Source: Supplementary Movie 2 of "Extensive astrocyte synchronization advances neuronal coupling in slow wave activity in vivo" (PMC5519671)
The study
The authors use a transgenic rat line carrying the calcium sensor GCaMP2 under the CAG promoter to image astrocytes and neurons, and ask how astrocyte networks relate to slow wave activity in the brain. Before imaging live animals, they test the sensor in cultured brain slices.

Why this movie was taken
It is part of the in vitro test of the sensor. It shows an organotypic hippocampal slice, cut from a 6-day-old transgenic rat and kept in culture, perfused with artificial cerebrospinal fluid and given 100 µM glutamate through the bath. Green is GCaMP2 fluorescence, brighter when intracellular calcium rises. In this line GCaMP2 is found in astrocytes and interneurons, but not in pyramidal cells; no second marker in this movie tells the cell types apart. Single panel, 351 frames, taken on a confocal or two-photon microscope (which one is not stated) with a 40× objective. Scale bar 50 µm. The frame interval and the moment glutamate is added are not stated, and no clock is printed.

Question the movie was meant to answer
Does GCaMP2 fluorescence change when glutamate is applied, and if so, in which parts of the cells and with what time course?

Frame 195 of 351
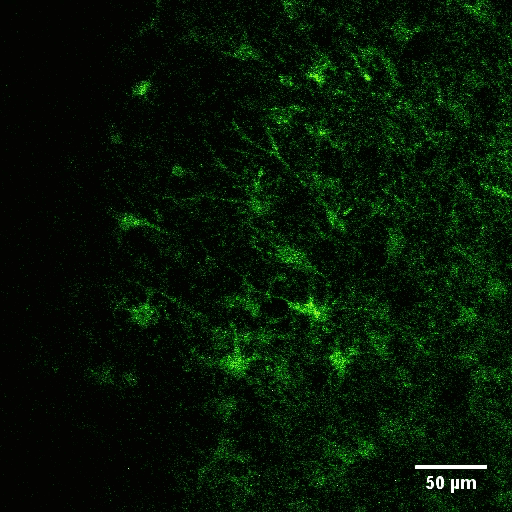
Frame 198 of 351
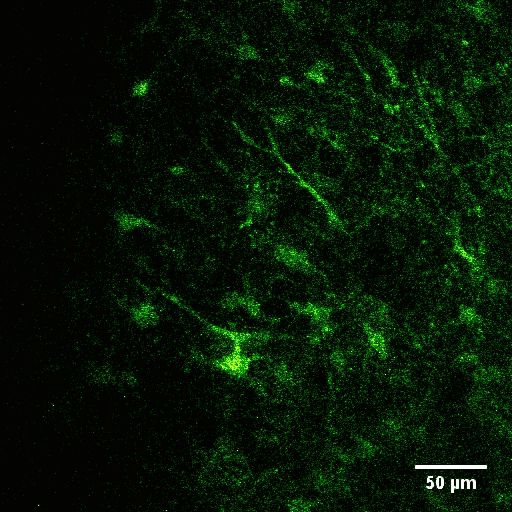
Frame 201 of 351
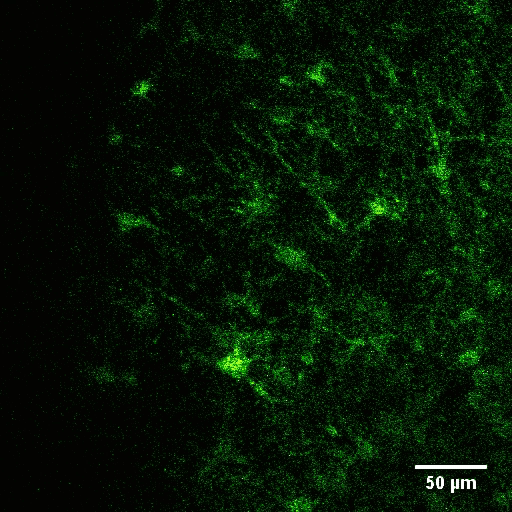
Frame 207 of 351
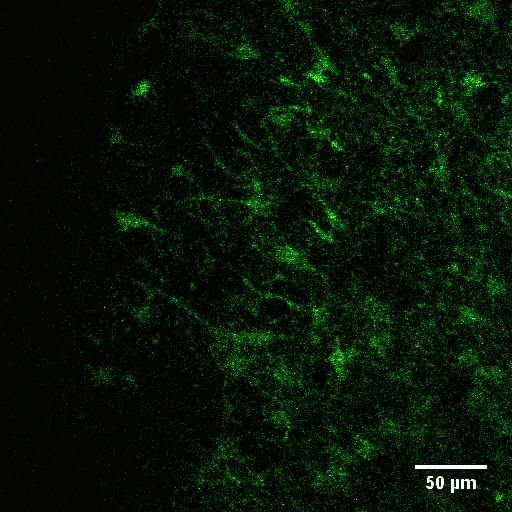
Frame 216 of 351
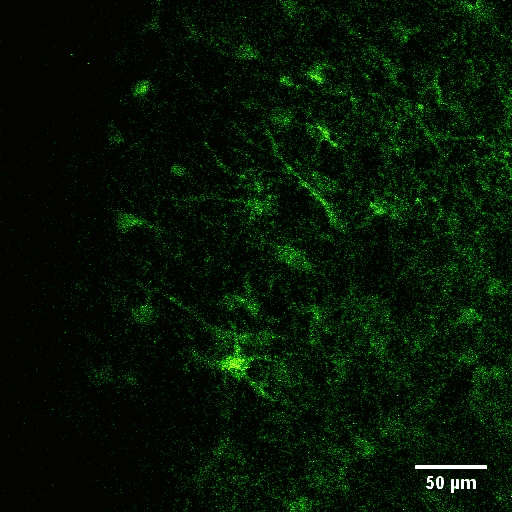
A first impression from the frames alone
A process-level calcium pacemaker keeps firing after it stops recruiting its own soma. The curved branch lights near 191-193, 206, 221, 238, 254 and 271, so roughly every 15-17 frames, and again weakly near 308 and clearly at 331. Its soma follows strongly at about 195, 212 and 224-229. At 238, 254, 271 and 331 the branch lights with little or no somatic flash. At 179, before the good run, the soma also rose little. The process rhythm therefore continues while process-to-soma transmission appears, fails and stays failed. Conditional spread to the soma is known in astrocytes from other work. The possible novelty is regular pacing in one branch with coupling that changes over minutes-like scales under sustained agonist. I infer a threshold for recruiting somatic stores that rises late in the response.

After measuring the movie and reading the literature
Rhythmic branch calcium waves sometimes reach the soma
In one branch in a glutamate-treated rat hippocampal slice, 17 nearly regular calcium waves ran towards a cell body, but only 6 of them raised it strongly, mostly in the middle of the response.

Limits first. This is one branch and one soma in one movie. No marker, volume imaging, drug clock or second glutamate slice is available, so cell identity and mechanism are untested. Soma responses were not significantly locked to the whole arc series (p=0.08), and soma size rises and falls partly with other somata (Spearman 0.625, p=0.007).

What is seen is still clear. A thin branch arching over a dark space flashes 17 times after the field responds to glutamate near frame 90. Intervals begin at 7-8 frames, settle at 14-17 and end at 21-23. Flash size stays at 37-48 grey levels through frame 254, falls somewhat later and is weak once, at 308. The same measure never exceeds 5.1 before the drug. In 14 of 14 events that could be timed at both ends, the distal end leads, so the rhythm arises at or beyond that end.

The soma responds strongly to 6 of 17 waves: 164, 192, 206, 222, 254 and 271. At 192, 206 and 222 brightness sweeps in order from branch through the proximal stretch to the soma and its far process. At 164 the far side of the soma rises first, so another input exists. The other 11 waves leave the soma at 8-22 grey levels. These are weak responses rather than silence: 15 of 17 exceed the pre-drug maximum of 10.9, and spill-over is possible.

The first reader was right about a steady branch with an unreliable soma. The timing was wrong: the first six waves also raise the soma only weakly, 178 fails, and after 238 the soma is partly recaptured three times. The claim of a late, lasting failure is not supported.

Why do waves fail? Much of the slow course may be field-wide: other somata are weaker early and almost silent at 308-331. Two failures, 178 and 238, are different, because other somata were as active as during the successes. These 2 of 17 events are the evidence for a local gate. Arc size, interval, previous soma event, nearby activity and field brightness do not predict success. The proximal stretch does (0.63, p=0.006), but it touches the soma.

The paper reports repetitive transients in soma and dendrites; Figs 1 and 2 and Supplementary Figs 1 and 2 do not separate branch from soma during glutamate. Conditional process-to-soma propagation is published, most closely in PMC11089000, with a threshold in PMC11649242 and models in checks. What is left is a clean beat-by-beat example, a new case of a known kind.

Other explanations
(a) Field-wide time course (glutamate arrival, then washout or desensitisation) explains most of soma gating (about 45% as the main contributor). For: correlation 0.625 with other somata; early weak and late silent phases are shared. Against: 178 and 238; partly 137-164 (others 1.21, 1.56, 1.19: two near-failures, one full success). Glutamate timing for this movie is not stated; Fig 2B has a bar at about 60-235 of 360 s. (b) Branch and soma are two touching or coupled cells (about 20%). For: no marker; at 164 the right side of the soma rises first (162.5 against 163.3-163.6). Against: continuous sweep at 192, 206, 222. (c) Coincident input from other branches. For: 164. Against: one-way sweeps; ring activity around the soma does not predict success (0.31, p=0.22). (d) Refractoriness. For: 178 and 238 follow strong events. Against: 206 and 222 also do; no correlation with the previous soma event (0.29, p=0.27) or interval (-0.01). (e) Focus, bleaching, dimming: under 5% for 178 and 238; may contribute after 254, where both baselines fall about 36%. (f) Interneuron dendrite rather than astrocyte: unresolved. (g) Noise: under 1% for the arc rhythm.

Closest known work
Nearest: PMC11089000 (opened, passages), mouse hippocampal astrocytes in vivo: events start in distal processes and either propagate to the soma or fade; propagation depends on arousal and, in low arousal, correlates negatively with preceding activity. Same: direction, conditional soma recruitment. Differs: no single branch followed beat by beat under bath agonist. PMC11649242 (opened, passages): soma activates above about 23% of the arbor, IP3R2-dependent, also with ATP in slices. Same: no-soma responses below a threshold. Differs: the variable is the number of active domains. PMC6284150 (opened, passages), model: processes spike more often, with narrower intervals, than the soma. PMC6482266 (opened, passages), model: soma frequency lower than process frequency. PMC10886878: search abstract only. Left as new: one beat-by-beat example (17 waves, 6 strong soma responses) of near-constant branch waves with changing soma capture in glutamate. No such paper found in ten searches of open titles and abstracts; older closed-access work unreachable.

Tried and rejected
Connected-area census: gave only 223 pixels for the clear event at 192, failed its positive control, not used. Permutation of soma locking: p=0.08, does not support locking across all events. Late-only and lasting failure: rejected. Field dimming as the cause at 238: rejected. Refractory and interval rules, coincidence from ring activity: no support. My first wording that failures are all-or-none and that gating is mainly local: withdrawn after a check. Half-rise times for events 96 and 103 run into neighbouring events and are ignored.

